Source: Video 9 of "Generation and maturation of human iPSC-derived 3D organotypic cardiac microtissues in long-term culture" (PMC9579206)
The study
The authors differentiate human induced pluripotent stem cells towards heart lineages in a flat layer, dissociate them on day 15 and let them aggregate without a scaffold in low-attachment wells. They keep these 3D cardiac microtissues for weeks to months and study their cell types, structure, metabolism and drug responses.

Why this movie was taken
It belongs to the set (Videos 9-14) for the doxorubicin test, a chemotherapy drug known to be toxic to the heart. Microtissues older than 50 days were left untreated or given 0.1 or 1 µg/mL for 6 days and filmed daily. The available text does not say which condition or day this file shows; by file order it may be an untreated control or a start-of-treatment recording. One microtissue is seen in transmitted light (grey scale, no fluorescent marker) on a confocal microscope at 37 °C. The methods give recordings of 15 s, equivalent to 60 frames per second; no clock is printed. Scale bar 200 µm.

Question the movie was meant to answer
What movement, if any, does the microtissue show, where, and with what rhythm, and what does its outline look like?

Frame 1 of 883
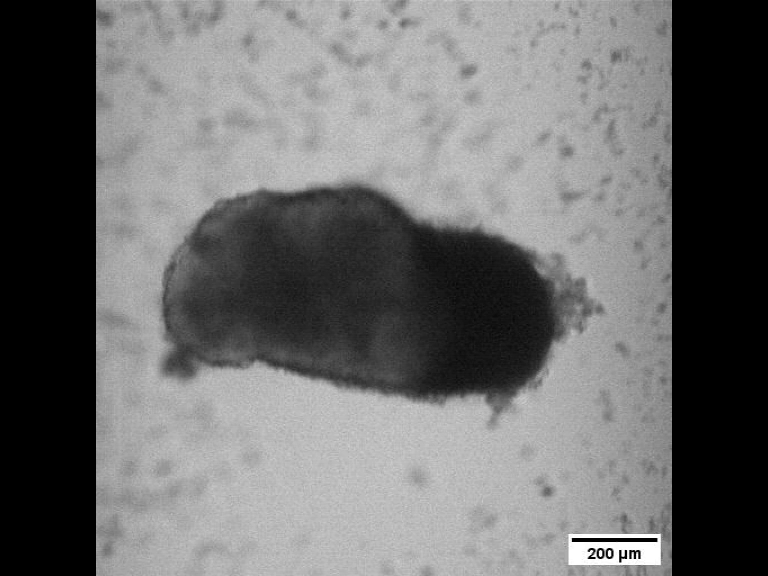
This cardiac microtissue is a self-assembled aggregate of iPSC-derived heart-lineage cells, expected to contain cardiomyocytes alongside non-muscle cells such as fibroblast-like and endothelial cells. In such tissue, pacemaker-like cardiomyocytes depolarise spontaneously and gap junctions pass the action potential on. Calcium entry then triggers release from the sarcoplasmic reticulum, and sarcomeres shorten against the surrounding matrix until calcium is pumped away. Doxorubicin can disturb this chain by damaging DNA through topoisomerase IIβ and by injuring mitochondria, so beating serves as a readout of function; whether this tissue received the drug is unknown.

The tissue is now a compact, cohesive body about 0.9 mm long and 0.4 mm wide, with two unequal domains meeting at a shallow waist, perhaps from fusion of two aggregates. One domain transmits some light and has a mostly smooth, sharp border, whereas the other is nearly opaque, so it is probably thicker or denser; opacity alone cannot reveal a necrotic core or cell type. Loose clumps cling mainly to the dense end, probably shed cells or debris, which long culture could produce without drug injury. A single frame cannot show whether the tissue is contracted, relaxed or quiescent; inward and outward movement of its border will tell.

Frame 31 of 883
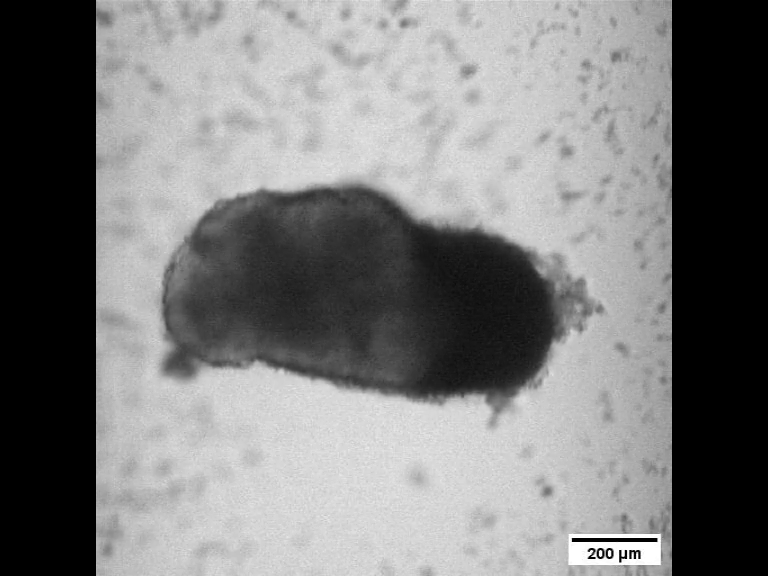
The tissue completes one full twitch in this half-second (30 frames at about 60 per second), returning to almost the same outline. The dense end and its attached clumps draw inward, the border retreating about 14 µm, while the shoulder beside the waist lifts outward by about 11-12 µm; both are at or near their greatest at frames 13-15. Surrounding particles stay put, which argues against stage movement. The dense end is largely back by frame 25, whereas the shoulder is then still raised about 4 µm and settles only by about 31. A peak near 0.2 s followed by slower recovery suits cardiomyocytes shortening on a calcium transient and relaxing as the sarcoplasmic reticulum and membrane exchangers clear it, though calcium is not measured here.

Because cell volume hardly changes during contraction, shortening in one direction should produce bulging in another, which could explain the lifted shoulder. One twitch cannot establish the rhythm or whether both domains contract. The overall brightening includes the background and therefore does not indicate tissue thinning.

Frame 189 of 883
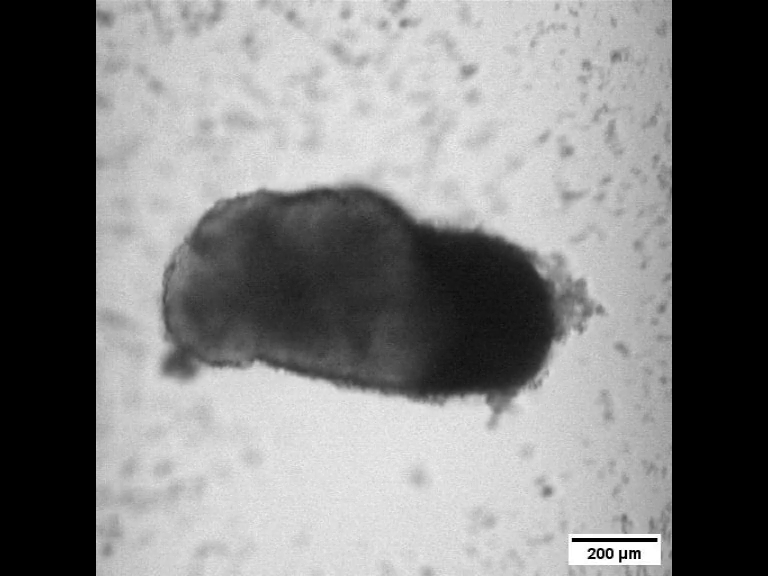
The tissue is beating: its cardiomyocytes contract and relax five more times, at about frames 41, 70, 100, 130 and 160, always from the same resting shape. In each beat the dense end's border pulls in about 14 µm toward the waist while the neighbouring shoulder lifts about 12 µm, both near their peak at frame 163. The far end of the lighter domain moves only 1-2 µm.

Shortening develops within about 70 ms. Relaxation is uneven: by frames 171-175 the dense end has recovered most of its stroke, but the shoulder only about half. The whole outline is truly still for only about the last 0.1 s before the next beat, while pacemaker-like cells probably depolarise toward threshold. A cycle of 30 frames gives two beats per second at the stated frame rate, and the first twitch fits that spacing.

The single, brief contraction suggests synchronous excitation through gap junctions, but one domain could be passively pulled by the other. Between beats the outline and attached clumps match frame 31, so there is no visible loss of integrity. Regular beating over a few seconds cannot identify the drug condition.

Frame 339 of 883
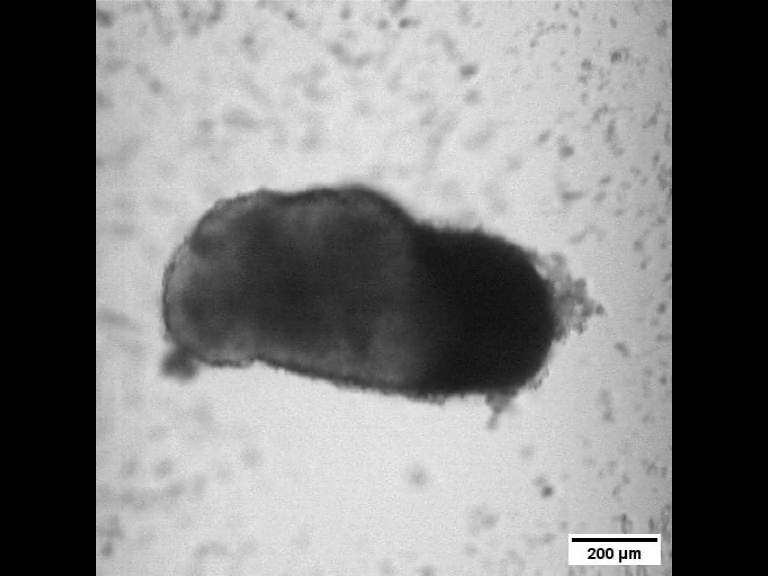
The microtissue keeps its rhythm and resting shape, so the same excitation-contraction cycle repeats without fatigue. Five further beats begin at about frames 191, 220, 250, 280 and 310, making eleven in a row with intervals of 29-31 frames, or about 120 beats per minute at the stated frame rate. This regularity suggests one dominant pacemaker region capturing the coupled cardiomyocytes, although I cannot locate it.

In the last of these beats the tissue is relaxed at frame 309 and fully contracted by 313, with a stroke of about 14 µm at the dense end and 12 µm at the shoulder; the attached clumps ride along. At 321 the dense end has recovered nearly three-quarters of its stroke, but the shoulder less than half, and the outline returns to rest only over the following frames, up to 339. Return to the same outline indicates no visible build-up of resting tension, so calcium clearance and ATP-dependent cross-bridge release probably keep pace with the rate. This speaks against acute contractile failure here, but not against doxorubicin exposure, whose injury can develop over days.

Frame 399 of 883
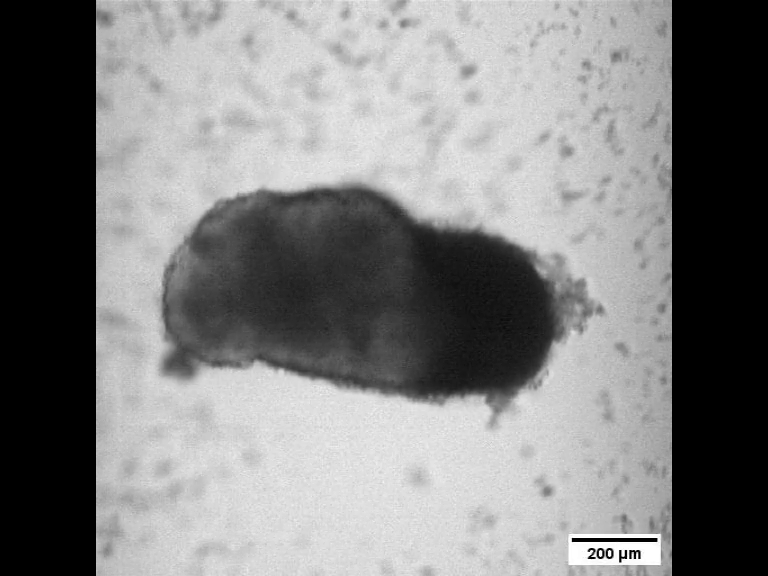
The cardiomyocytes fire two more full beats on schedule, starting at about frames 340 and 370. In the second, the tissue is relaxed at frame 369 and contracted by 373, with the dense end drawn in about 15 µm and the shoulder lifted about 12 µm. At 381 the dense end has regained about three-quarters of its stroke while the shoulder is still more than halfway up, and the outline is at rest by 399. The pacemaking cells therefore hold two beats per second.

The thirteen beats so far have dense-end strokes within about 1.5 µm of one another and show no strong-weak alternation. Such alternation can appear in cardiac tissue when calcium stores refill incompletely at fast rates, so here the sarcoplasmic reticulum probably reloads within each half-second cycle, though calcium is not measured. The far lighter end again barely moves; it may hold fewer contractile cells, be stiffer, or be anchored.

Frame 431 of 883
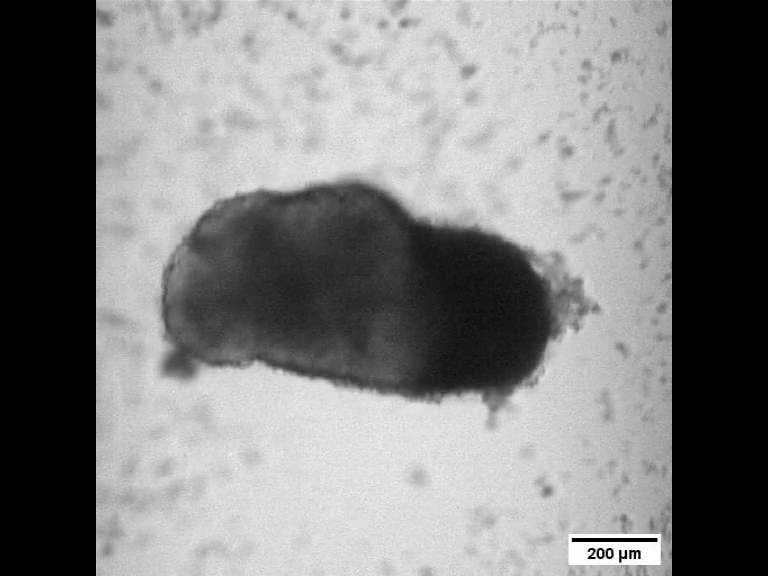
The cardiomyocytes complete the fourteenth beat and have already begun the fifteenth, so two consecutive cycles are visible here. The tissue is relaxed at frame 399 and shortened at 404-405 with the shoulder lifted. By 411 the dense end has recovered about three-quarters of its stroke, but the shoulder is still about 6 µm up; it eases to 4 µm at 415 and reaches rest only at about 425. By 431 the dense end has again drawn in about 11 µm and the shoulder has risen by 9 µm. These beats keep the 30-frame spacing, with no dropped beat.

Relaxation proceeds without any extra contraction, which argues against ectopic beats large enough to move the outline. Pacemaker-like cells probably depolarise toward threshold while the muscle cells finish clearing calcium. The fully still phase is only about 0.1 s, so the tissue relaxes completely but with little time to spare at this rate. Each beat deforms the same regions, suggesting a repeatable activation route or fixed mechanical constraints; this view cannot separate the two.

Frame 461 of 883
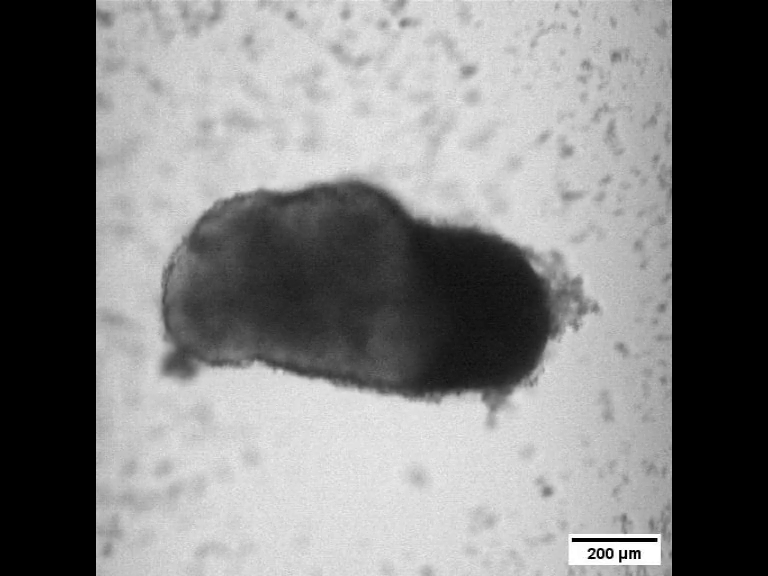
The cardiomyocytes finish the fifteenth beat, rest, and start the sixteenth. The dense end eases back through frames 436 and 441 and is within about 1 µm of rest by 447, but the shoulder is then still 3 µm up and settles only by about 453. The outline is still through 457, and by 461 the dense end has again drawn in about 13 µm and the shoulder risen about 10 µm. The beats remain about 30 frames apart, their timing varying by no more than a frame or so.

Shortening appears within four or five frames (about 70-80 ms), while recovery to near rest takes about 15 frames at the dense end and about 20-25 at the shoulder. This asymmetry is expected: calcium release switches sarcomeres on almost together, whereas relaxation waits for calcium reuptake, cross-bridge detachment and elastic recoil of the matrix.

In other iPSC-derived cardiomyocytes, insufficient inward-rectifier potassium current together with a persistent pacemaker (funny) current causes spontaneous activity (PMC8235371); similar properties could sustain this brisk rhythm, though membrane voltage is not measured.

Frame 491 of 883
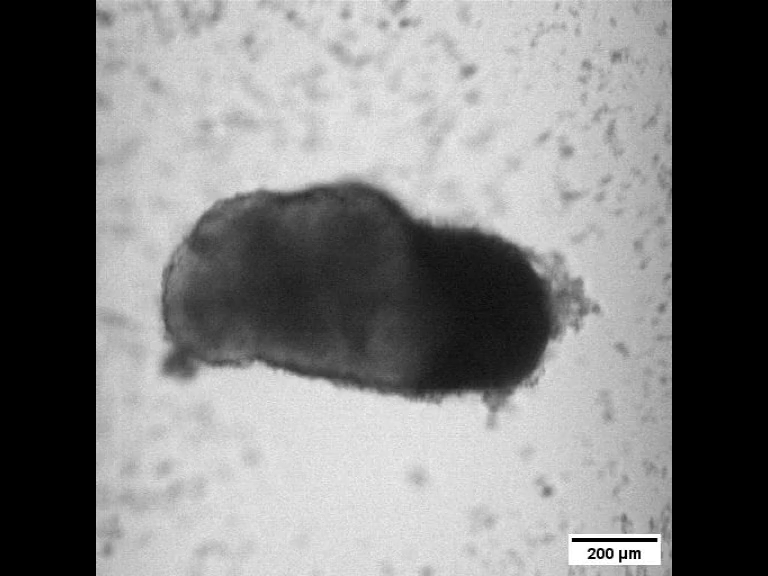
The cardiomyocytes relax and then fire the seventeenth beat. At frame 467 the dense end has already given back about a third of its stroke while the shoulder is still about 9 µm up, so the contraction has a rounded peak and no held plateau. By 471 the dense end has regained most of its length but the shoulder only about half; the shoulder is still 3 µm up at 477, and the tissue is at rest by about 485. By 491 the dense end has again drawn in about 10 µm, close to the 30-frame schedule.

The dense end and shoulder start to move together, within two frames (about 33 ms), but recover at different rates. In other work, stem-cell-derived cardiomyocytes conduct at about 5 cm/s (PMC9031673), which would cross 0.9 mm in roughly 20 ms. Activation spreading through gap junctions could therefore look simultaneous here, and apparent synchrony neither locates the pacemaker nor excludes passive pulling of one domain by the other.

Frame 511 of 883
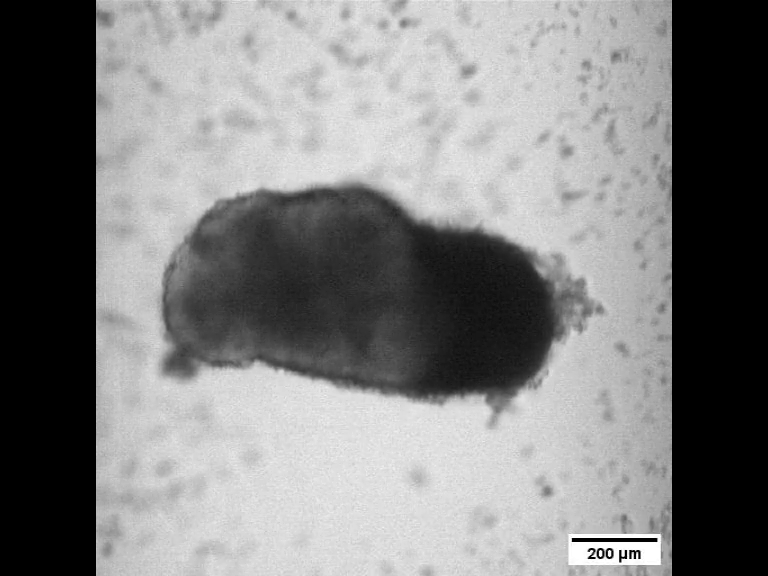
The cardiomyocytes complete the seventeenth beat and relax. Shortening is still growing at frame 491 and near its peak at 494-495, about 13 µm at the dense end. The dense end then moves outward quickly, with most of its stroke recovered by 501, roughly 130 ms after the peak. The shoulder lags: at 501 it is still about half raised, at 505 about 4 µm up, and it keeps sinking through 511. Falling calcium and detaching cross-bridges would explain the return, though neither is measured.

The border opposite the shoulder moves in the same direction as the shoulder by 2-3 µm. My earlier volume-conserving bulge is therefore incomplete: bending or rocking about the less mobile lighter end probably contributes, as would occur if contractile fibres were unevenly distributed.

The small clump hanging from the dense end tilts as its base moves with the tissue, while its tip shifts less. It is probably loosely attached material carried passively, rather than tissue beating independently.

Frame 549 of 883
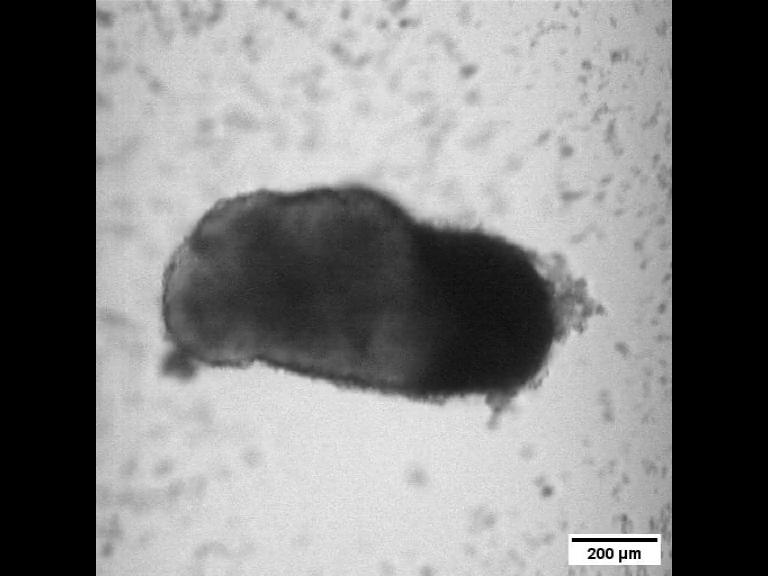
The cardiomyocytes fire the eighteenth beat, then relax. The tissue is quiet at frame 517. By 524-525 the dense end has drawn inward by about 12 µm and the shoulder has risen by about 11 µm. By 531 the dense end has regained about three-quarters of its stroke, but more than half of the shoulder's lift remains; nearly 3 µm is left at 537, and the outline is at rest by the mid-540s. The beat falls where the 30-frame cycle predicts, and the stillness at 549 fits a next contraction due at about that time or shortly after.

Each twitch ends fully before the next begins, with no fusion into a sustained contraction. In heart muscle this separation is enforced by the long action potential, which keeps cells refractory through much of the twitch; the same mechanism probably operates here, though voltage is not measured. The stroke and resting shape have not visibly declined since the earlier beats.

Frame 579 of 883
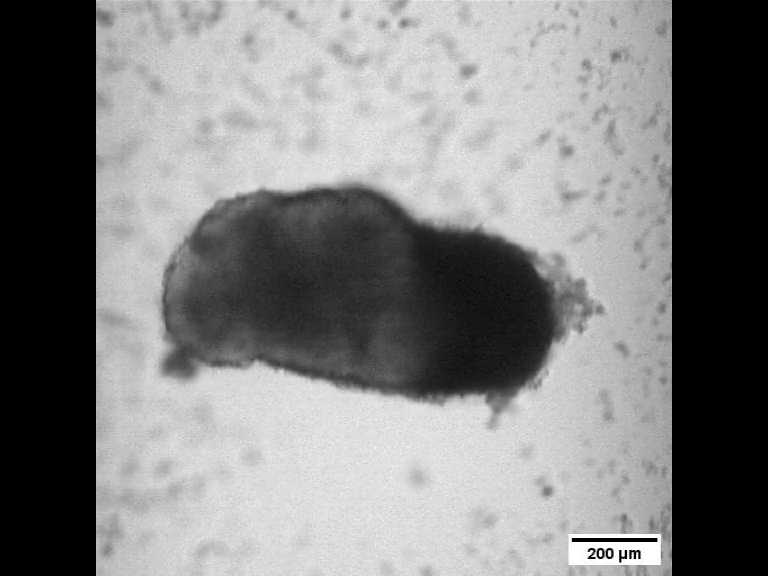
The cardiomyocytes fire the nineteenth beat, and the tissue then relaxes, so neither rhythm nor stroke is failing. At frame 549 the tissue is still relaxed; by 554-555 the dense end has drawn in about 12 µm and the shoulder has risen about 11 µm. At 559 the dense end is still about 5 µm short of rest and the shoulder still 7-8 µm up. By 565 the dense end is nearly home while the shoulder keeps 4 µm of lift, and the whole outline is at rest only from about 572 to 579.

The dense end therefore rises and recovers most of its stroke within about 12-13 frames (about 200 ms), whereas the shoulder needs most of the half-second cycle. The two regions are switched on together but let go at different speeds, so local differences in calcium clearance, cross-bridge detachment or tissue recoil probably set the relaxation.

The nineteen onsets average 30.0 frames apart, or 120 beats per minute at the stated rate, with a scatter of about a third of a frame. Such steadiness favours one dominant pacemaker source, though competing sources that synchronise electrically could look the same.

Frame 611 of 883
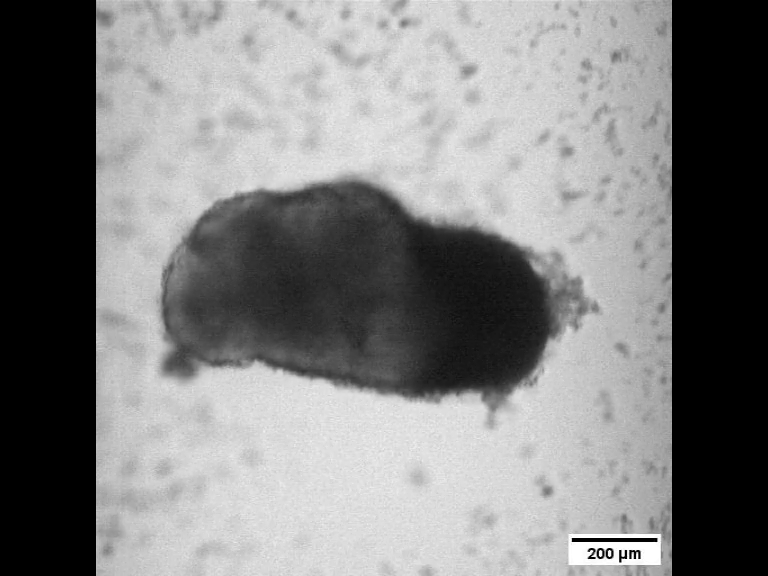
The cardiomyocytes complete the twentieth beat, rest briefly, and begin the twenty-first. From rest at frame 579, the dense end is drawn in and the shoulder raised at 584-585. At 590-591 the dense end is about three-quarters recovered, but more than half of the shoulder's lift remains; the shoulder is still 4 µm up at 595 and reaches rest shortly before 606. By 611 the same regions have moved again, the dense end by about 13 µm. The rate is unchanged at 120 beats per minute.

Along the body's length the dense end moves about 11-12 µm, and the far end shifts 1-2 µm the same way, so the 0.9 mm body shortens by only about 1%. In other work, sarcomeres of iPSC-derived cardiomyocytes shorten by about 9-10% (PMC6485312). The tissue's modest figure probably reflects poorly aligned myofibrils, non-muscle cells and matrix that resist shortening, or contraction of only part of the body; it need not mean weak muscle cells. The lower border shifts slightly toward the shoulder side, supporting some bending.

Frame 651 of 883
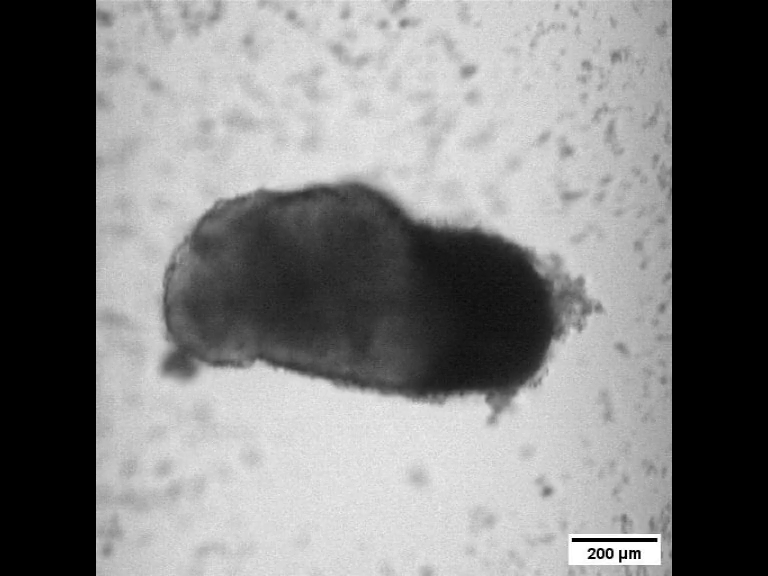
The cardiomyocytes relax from the twenty-first beat, rest briefly, and carry the twenty-second past its peak. At frame 621 the dense end is still about 3 µm short of rest and the shoulder 6 µm up; the shoulder reaches rest only by about 633, and the outline is still at 637. At 640-641 the dense end is already drawn in and the shoulder is rising. Shortening peaks around 643 at about 15 µm, has given back a third by 647, and at 651 the dense end is three-quarters recovered. The spacing stays at 30 frames (two beats per second).

Mechanical activity lasts about 16 frames (270 ms) at the dense end but 20-25 frames (roughly 350-400 ms) at the shoulder, most of the cycle. At 651 the shoulder is still lifted over 6 µm, more than half its stroke, as also seen at 531, 559 and 591. This repeated lag could mean slower calcium clearance in shoulder cardiomyocytes, but slow viscoelastic recoil of matrix and non-muscle cells fits equally well; outline motion cannot separate them.

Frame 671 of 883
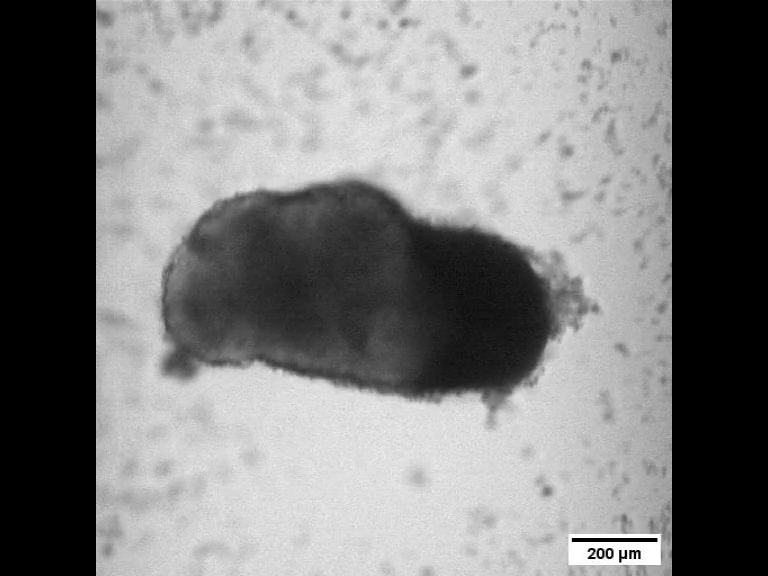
The cardiomyocytes finish relaxing, rest through a short diastole, and fire the twenty-third beat on schedule. The shoulder lift left at frame 651 falls to 4 µm at 655 and 2 µm at 659, and the outline is then still to about 668 with no extra contraction. By 671 the dense end has drawn in about 13 µm and the shoulder has risen about 10 µm. Most of the shortening therefore develops within two to three frames (35-50 ms), faster than earlier sampling could show, as expected if gap junctions recruit the cells almost together and calcium release is prompt. The average interval is still 30.0 frames, or 120 beats per minute at the stated rate.

The far lighter border shifts outward by about 1.5 µm, in the same direction as the dense end. A freely shortening body would draw both ends inward, so part of the motion is rocking or bending, and that end is not firmly anchored along its whole border.

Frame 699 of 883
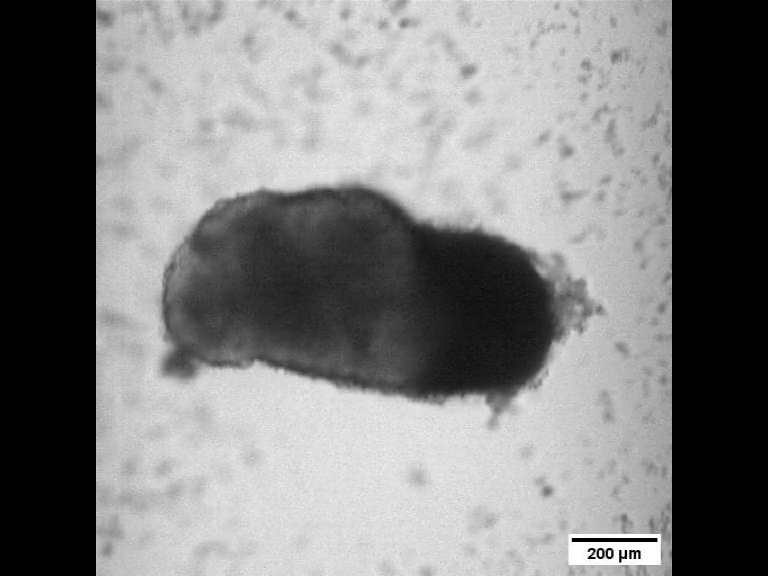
The cardiomyocytes relax from the twenty-third beat and the tissue settles into diastole. At frame 671 the dense end is drawn in and the shoulder raised. At 677 the dense end has begun to return, with about 8 µm left, while the shoulder is still 10 µm up; at 681 about 3.5 and 6 µm remain, at 685 about 1.5 and 4 µm, and the whole outline is still only for the last frames before 699. The next beat is not yet visible at 699, so this cycle is at least 29 frames long and remains compatible with two beats per second.

This tissue has no blood filling or opposing muscle to stretch it. Once cross-bridges detach, re-lengthening by more than 10 µm must come from stored elastic energy, probably in titin within sarcomeres and in the surrounding matrix and non-muscle cells.

As the dense end moves outward, the far lighter border swings back inward by about 3 µm, overshooting its resting place by about 1.5 µm before it returns. The swing supports the rocking or bending proposed at 671; slower shortening of the far cells, showing once the dense end lets go, could also contribute.

